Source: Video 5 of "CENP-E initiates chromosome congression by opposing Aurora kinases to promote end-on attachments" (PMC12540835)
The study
The authors block, remove or restore the kinetochore motor CENP-E in dividing human RPE-1 cells, alone or with other perturbations, and track chromosomes lying near the spindle poles (polar chromosomes).

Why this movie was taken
It compares four perturbations, one cell per panel. Top row, CENP-E kept inhibited (GSK-923295): left, Aurora B inhibitor plus MG132 (proteasome inhibitor, used to block premature anaphase); right, Aurora A inhibitor. Bottom row, CENP-E reactivated by inhibitor washout: left, BubR1 depleted by siRNA plus MG132; right, phosphatases PP1/PP2A inhibited with okadaic acid. Cells express CENP-A-GFP (kinetochores) and centrin1-GFP (centrioles); both are GFP, and colour codes depth, not protein. Confocal maximum projections. The printed clock runs from 00:00 to 50:00, apparently min:s; in the related figures time counts from drug addition or washout. Scale bar 5 µm. Three panels are black in the last frame, where no image is shown.

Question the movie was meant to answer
Under each condition, do kinetochores near the poles change position over time, and if so when, how and where to?

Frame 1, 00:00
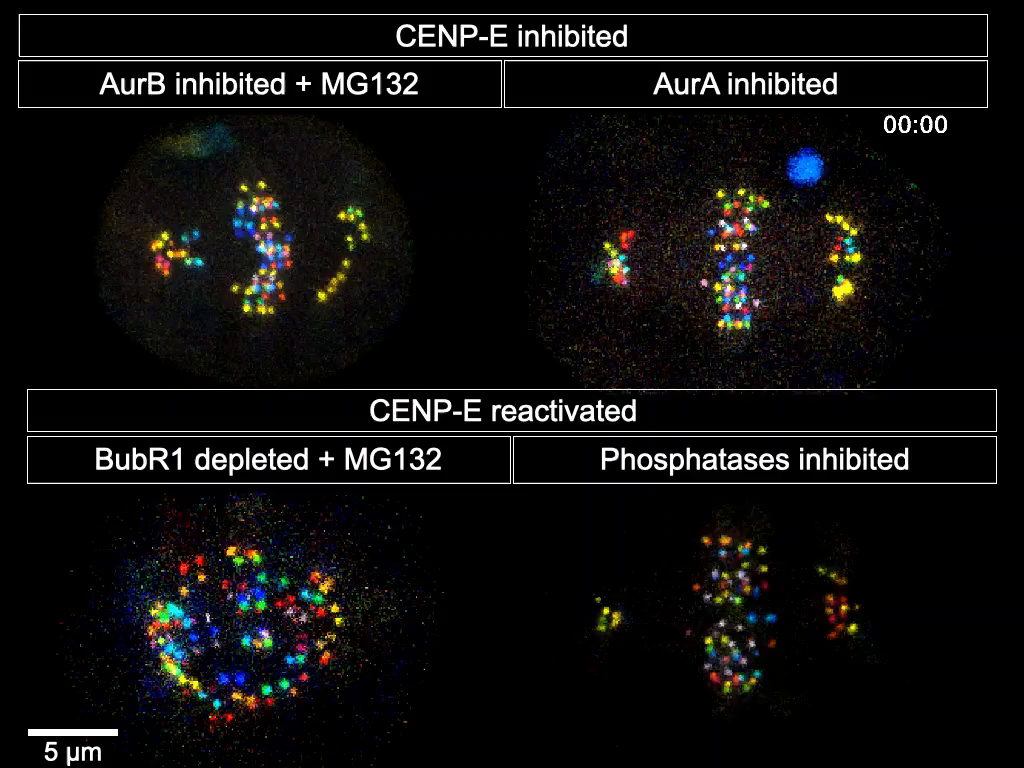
In each of these dividing RPE-1 cells, a microtubule spindle is trying to gather all chromosomes midway between its two poles. CENP-A-GFP marks every chromosome's pair of sister kinetochores; centrin1-GFP marks the centrioles at the poles, which cannot be told from kinetochores by label alone. Normally, dynein can draw early chromosomes poleward along microtubule sides, and CENP-E, a plus-end-directed motor, helps bring them to the equator, where end-on attachments hold sisters to opposite poles. Aurora B at centromeres and Aurora A near poles phosphorylate outer-kinetochore proteins and weaken those attachments; PP1 and BubR1-recruited PP2A oppose them. The movie asks whether lowering kinase activity lets polar chromosomes move without CENP-E, and whether impairing the phosphatase side blocks movement when CENP-E returns.

Both Aurora-inhibitor cells and the okadaic acid cell show the CENP-E-block state: most kinetochores sit in an equatorial plate, many as close pairs, while a minority remains clustered beside both poles, across a nearly empty gap. These spindles are therefore bipolar and most chromosomes have aligned. The BubR1-depleted cell has no compact plate; its kinetochores spread around a ring and through its interior, with a dense group on one side, probably reflecting poor attachment stability, an earlier stage or a tilted spindle.

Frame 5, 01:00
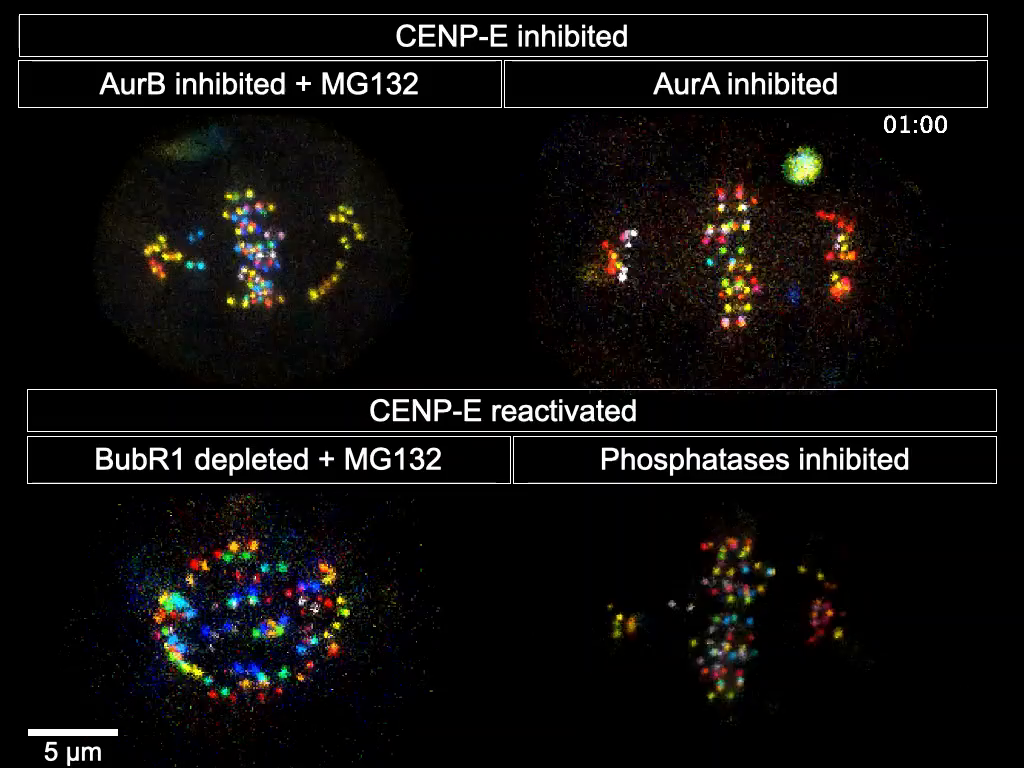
No chromosome has clearly left a pole yet. In the okadaic acid cell, one pole has come about 0.8 µm closer to the plate, and its polar chromosomes came with it, so this is the half-spindle shortening and not congression. A kinetochore pair has also appeared in the formerly empty gap beside the plate. It lies at the plate's depth, not the pole cluster's, and more than 2 µm from that cluster, so it has probably strayed from the plate. Restored CENP-E would be expected to carry polar chromosomes along microtubule sides, but nothing here shows that.

With CENP-E still blocked, neither Aurora-inhibited cell has released its polar groups, while plate kinetochores rearrange locally. The shared depth-code change in the Aurora A panel is probably a focus shift.

BubR1-depleted kinetochores are reshuffling without forming a compact plate. Several central sister pairs now lie along the same axis, pointing toward dense groups on either side. This favours a bipolar spindle with many chromosomes still near its poles, and weakens the earlier suggestion of a tilted one.

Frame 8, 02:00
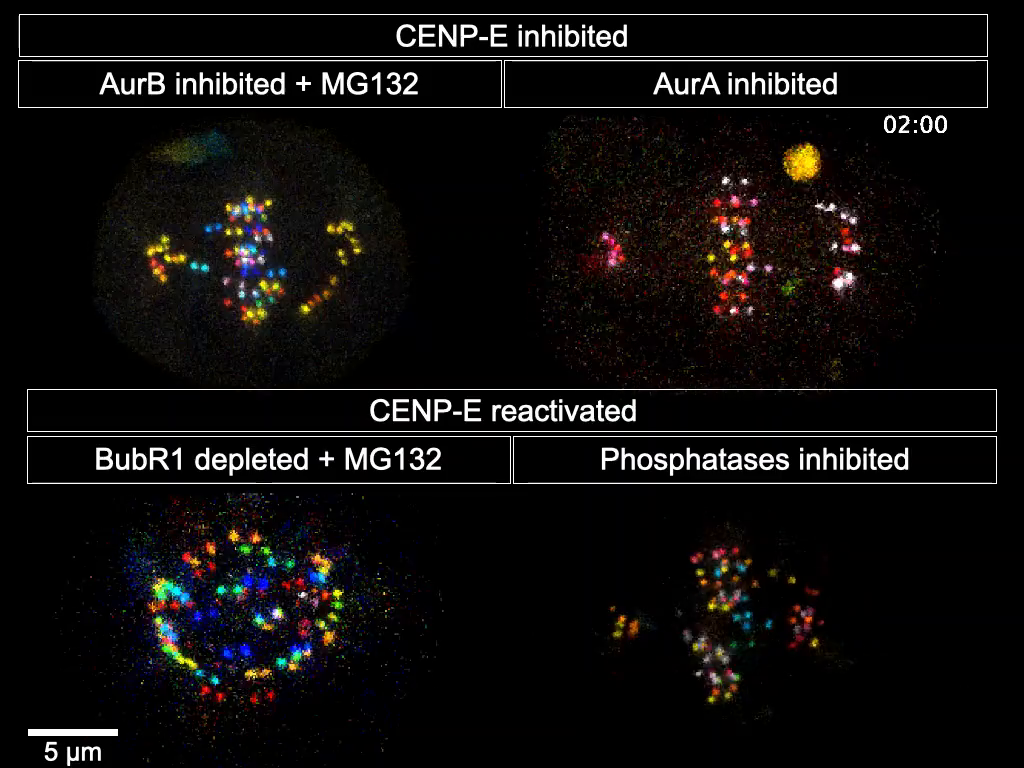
Blocking Aurora B may now be letting a polar chromosome move without CENP-E activity. In that cell, one of the two sister pairs on the plate-facing side of a pole group is gone from its place, and a pair at similar depth lies beside the plate, about 1 µm closer. Probably lower Aurora B phosphorylation is letting its kinetochores hold microtubule ends, but a plate pair straying outward is not excluded. The other pair and both pole clusters largely remain.

In the okadaic acid cell the stray pair is again close to the plate. On the opposite side the whole pole has come nearly another 1 µm closer, carrying its chromosomes with it, and one sister pair has now outpaced that pole by about 0.5 µm. This is the first hint that a polar chromosome is congressing with CENP-E restored.

The Aurora A-inhibited cell keeps its polar groups; one looks smaller, but depth drift could have taken kinetochores out of the imaged volume.

BubR1-depleted kinetochores still reshuffle without a plate, with dense groups on both sides.

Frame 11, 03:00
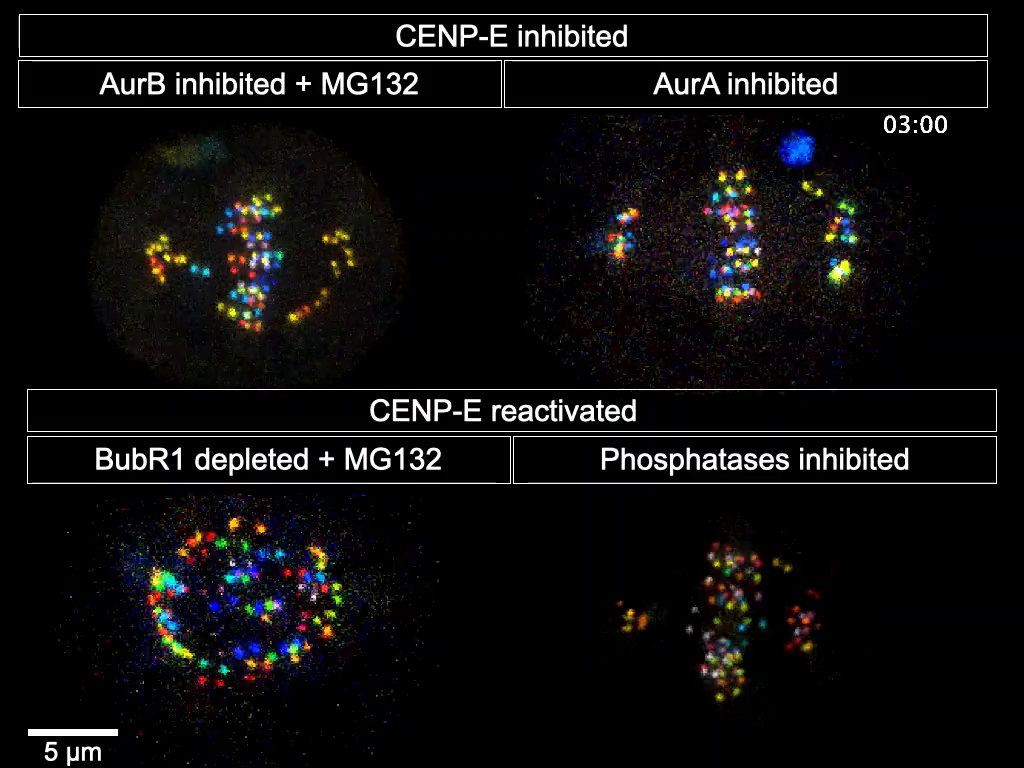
Both Aurora-inhibited cells now hint at polar chromosomes moving without CENP-E activity. With Aurora B blocked, the pair lying beside the plate has moved about 0.5 µm closer and reached its edge, which fits gradual congression, although a stray plate pair returning would look the same. On the opposite side, the tip of the polar arc has advanced plateward by about 0.9 µm while the upper kinetochores gained only about 0.3 µm, so the whole pole did not simply shift.

With Aurora A blocked, one sister pair has separated from its polar group, moving plateward beyond the general drift of the cell; weaker phosphorylation near the pole may be letting it gain microtubule attachments. The opposite group looks full again, so its earlier shrinkage was probably focus.

In the okadaic acid cell the inward pair has gained little beyond the continued approach of its pole, and both polar groups persist. BubR1-depleted kinetochores remain dispersed, with central pairs still spanning the axis between dense side groups.

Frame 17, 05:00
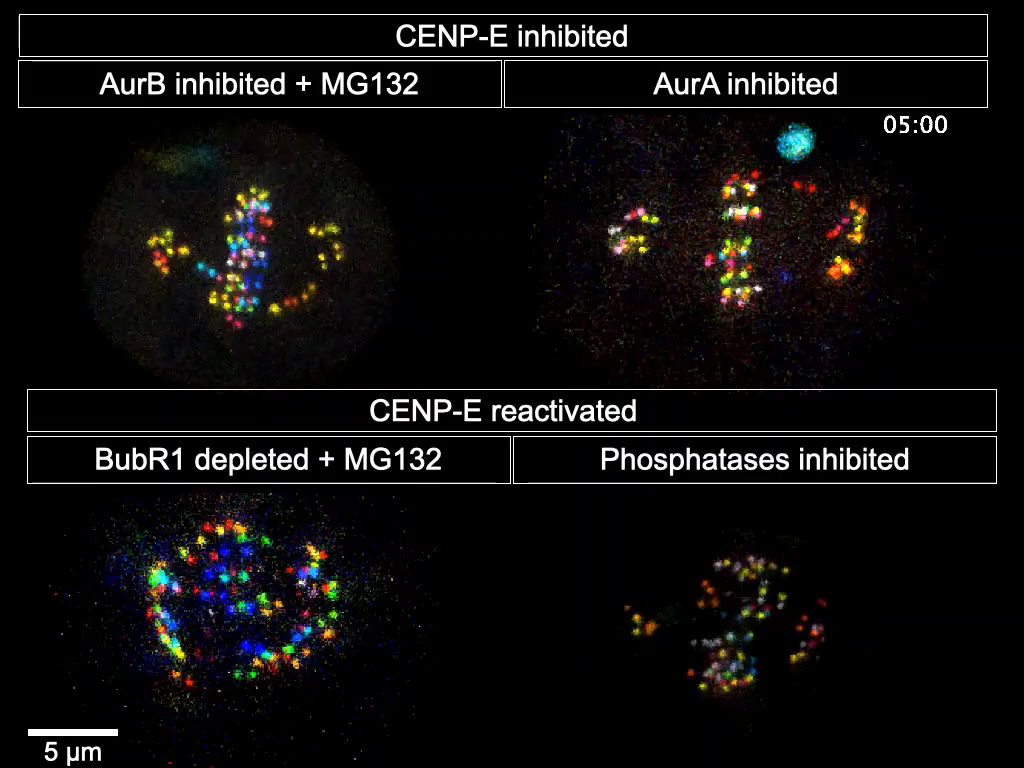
With CENP-E still blocked, inhibiting Aurora B is now letting chromosomes leave both pole groups. The second sister pair beside one pole has moved about 0.8 µm closer to the plate, one sister leading and almost touching it, while the pole group came in much less. On the opposite side, the lower arc advanced about 0.5 µm relative to the plate and its tip nearly reaches it, supporting the earlier hint. Microtubule capture by less-phosphorylated kinetochores probably drives this.

With Aurora A blocked, the separated pair gained roughly another 0.4 µm, and a pair now projects plateward from the opposite group, though most polar kinetochores stay put.

In the okadaic acid cell, restored CENP-E is probably moving chromosomes off one pole even with PP1/PP2A inhibited. The leading pair has come within about 1 µm of the plate's edge although the pole itself no longer approaches, and a bright pair that began behind that pole now lies almost 1 µm ahead of it. Meanwhile the plate has loosened: kinetochores spread outward and a gap opens in its middle, perhaps because unopposed phosphorylation weakens attachments.

BubR1-depleted kinetochores still form no plate.

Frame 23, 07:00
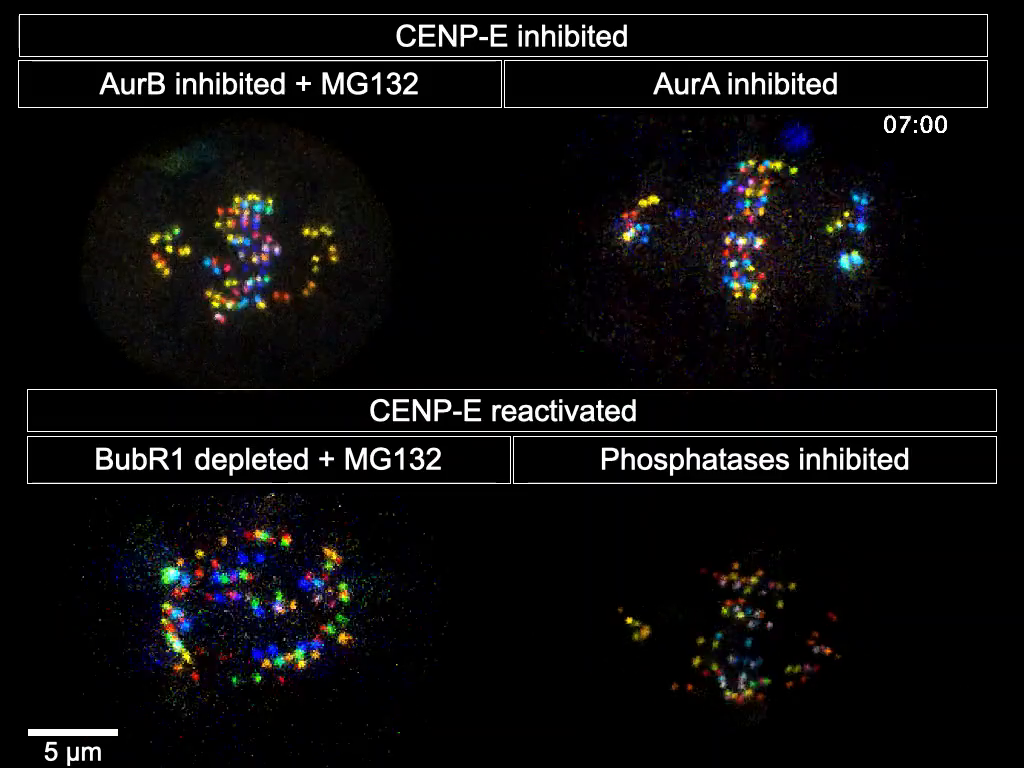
With CENP-E still blocked, a polar chromosome in the Aurora A-inhibited cell has now apparently completed its trip: the separated sister pair lay well outside the plate at 05:00, was still apart at 06:00, and now sits at the plate edge, about 1.5 µm closer after allowing for plate drift. That acceleration would fit kinetochores gaining microtubule attachments once phosphorylation falls, although the depth code shifted, so its identity is probable. Both pole groups otherwise persist, except that a faint pair has just moved out of the opposite group into the gap.

With Aurora B blocked, the second pair has merged with the plate edge, and the tip of the opposite arc has apparently joined it too, with the next pair following by about 0.5 µm. The remaining polar kinetochores hardly moved, so chromosomes leave singly.

In the okadaic acid cell, polar chromosomes keep leaving one pole: the bright pair is now about 2 µm ahead of that pole, and two more pairs string out behind and beside it. The plate's middle has refilled, so the loosening was partly transient. Yet on the other side one pair strays about 1 µm farther from the plate, so gains and losses happen together. BubR1-depleted kinetochores still form no plate.

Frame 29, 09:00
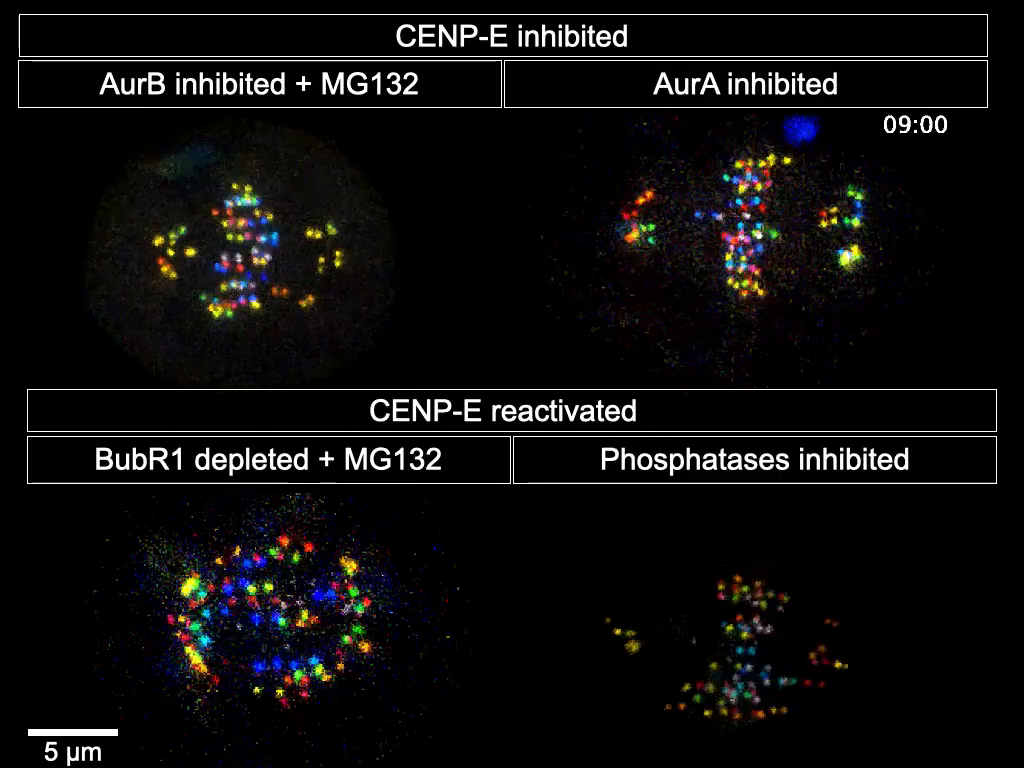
Blocking Aurora A continues to let chromosomes congress without CENP-E activity. A faint sister pair that was in the gap at 07:00 has moved steadily about 1.3 µm toward the plate, and its leading sister has nearly reached it. It comes from the pole opposite the one that released the first pair, probably the pair seen projecting from that group at 05:00, so both poles have now lost a chromosome. The facing pair of the other group has also inched inward, while most polar kinetochores wait.

With Aurora B blocked, congression mostly paused. The plate has straightened, probably taking in its newest arrivals, but the two pairs trailing from the polar arc have not closed on it. The outer one has only pulled farther from its group.

In the okadaic acid cell, chromosomes stream from one pole toward the plate as separate pairs. One pair has advanced roughly 1 µm to the plate's margin, the bright pair follows within about 1 µm of the edge, and a third trails behind them. CENP-E may transport them even if their attachments hold poorly. On the other side a stray pair sits nearly 4 µm from the plate's centre, out toward the pole. Beyond drift, BubR1-depleted kinetochores remain dispersed.

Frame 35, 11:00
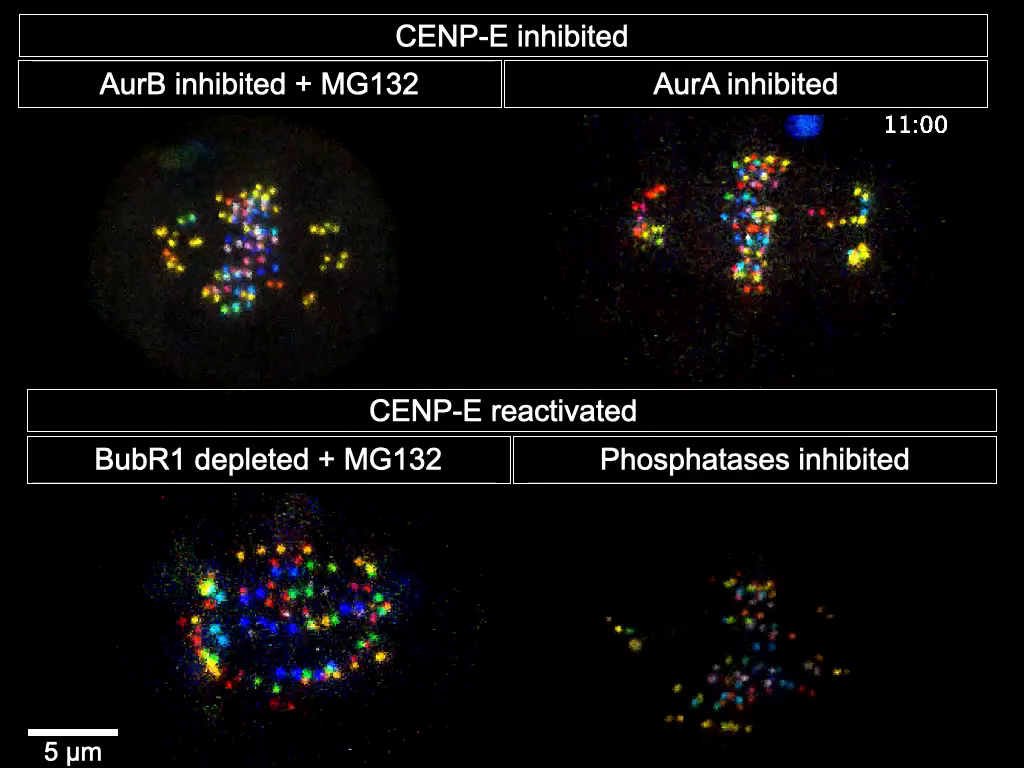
Without CENP-E activity, the Aurora A-inhibited cell now brings a chromosome to its plate. The faint sister pair in the gap has closed about 0.7 µm relative to the plate over two minutes and merged with its edge. The facing pair of the opposite group has also left, gaining about 1.4 µm after allowing for drift, with another pair stretched out behind it. Both groups otherwise stay by their poles. This one-at-a-time release fits kinetochores gaining microtubule attachments individually, rather than whole clusters being pushed inward.

With Aurora B blocked, the inner of the two trailing pairs has closed the last half micrometre or so and now touches the plate. The outer pair and both pole clusters hold their positions, so congression resumes only locally.

In the okadaic acid cell, the bright pair has reached the plate's edge from one pole, and the remaining polar chromosomes on that side creep inward by about 0.3 to 0.6 µm. That polar group has visibly thinned. The plate itself is thin in its middle and fanned out toward one end, with the stray pair still out toward the other pole, so attachments probably remain insecure. BubR1-depleted kinetochores drift with the cell but still form no plate.

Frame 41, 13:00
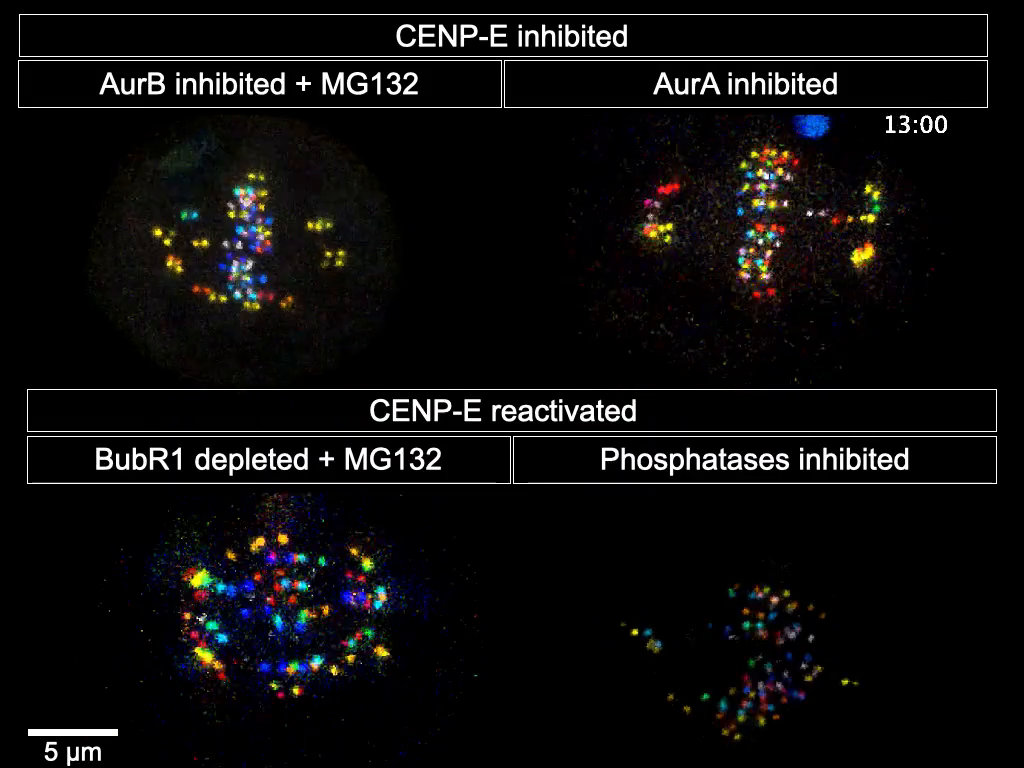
With CENP-E still blocked and Aurora B inhibited, another chromosome is completing congression. The outer of the two pairs trailing from the polar arc, stalled until 12:00, covered about 1.2 µm in the next minute and is now just outside the plate's edge. Hesitation followed by a fast run would fit a waiting kinetochore that finally gains effective microtubule attachment, which is probable but not visible here. A pair facing the plate from the opposite group has inched inward by about 0.4 µm, while the remaining polar pairs hold and the plate narrows.

With Aurora A blocked, the facing pair and the one behind it each gained about 0.4 µm relative to the drifting plate. Both remain in the gap, and the pole clusters simply drift with the cell.

In the okadaic acid cell, one pole is nearly cleared. The pair trailing at 11:00 has merged with the plate, and the last two groups have each gained about 1 µm and stand near its edge, leaving little beside that pole except a bright doublet, probably centrioles. CENP-E therefore seems able to bring chromosomes in here despite phosphatase inhibition. The other pole keeps a small cluster, and the fanned plate has partly regathered. BubR1-depleted kinetochores remain dispersed, with dense side groups and no compact plate.

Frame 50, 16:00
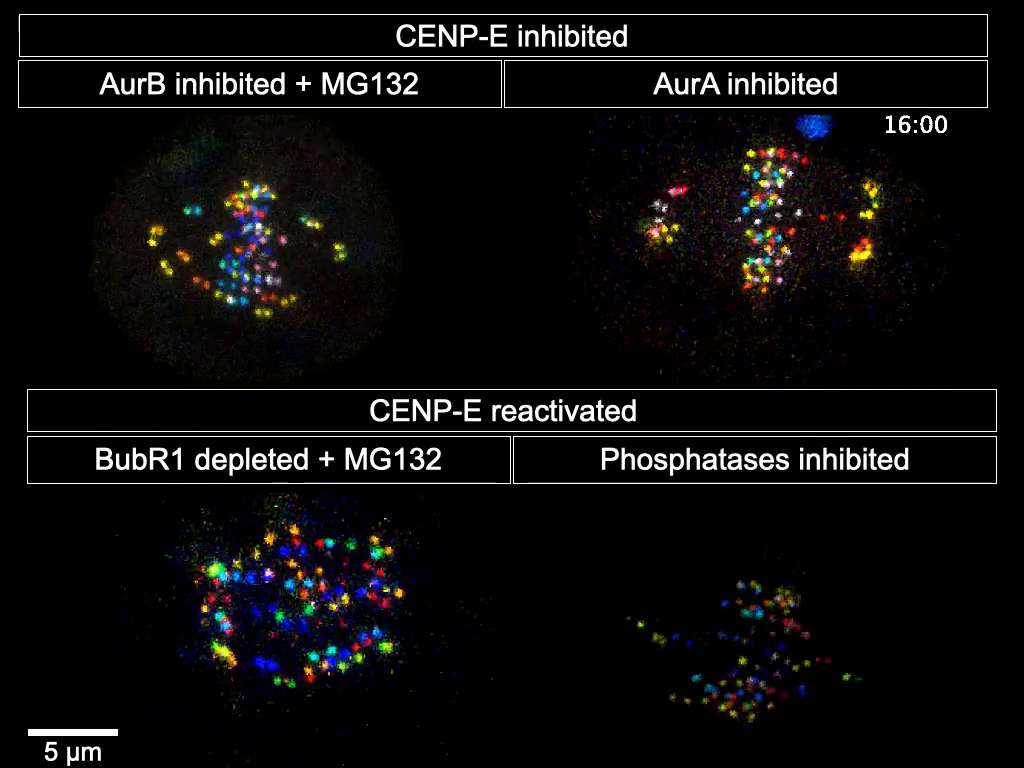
Without CENP-E activity, the Aurora A-inhibited cell delivers another chromosome. The pair facing the plate from the second pole group advances well over 1 µm relative to the plate, and it is now at the edge with its trailing sister still just outside. The pair behind it gains only about 0.7 µm, while the pole clusters mostly drift with the cell. Such unequal progress again points to each kinetochore gaining attachments separately.

With Aurora B blocked, the pair that hesitated and then ran is now at the plate edge. On the opposite side, a pair has stretched along the spindle axis, its leading sister about 0.5 µm farther in while its neighbour shifted outward, so this is not pole movement. Stretch suggests its leading sister is being pulled toward the plate.

In the okadaic acid cell, the second pole now releases a chromosome too. A pair that sat beside its bright spot at 13:00 has moved over 1.5 µm away from that pole into the gap. Beside the first pole only the bright doublet remains, with one pair between it and the plate, whose middle is sparse.

BubR1-depleted kinetochores now partly fill the space between the centre and one dense side group, but no plate forms.

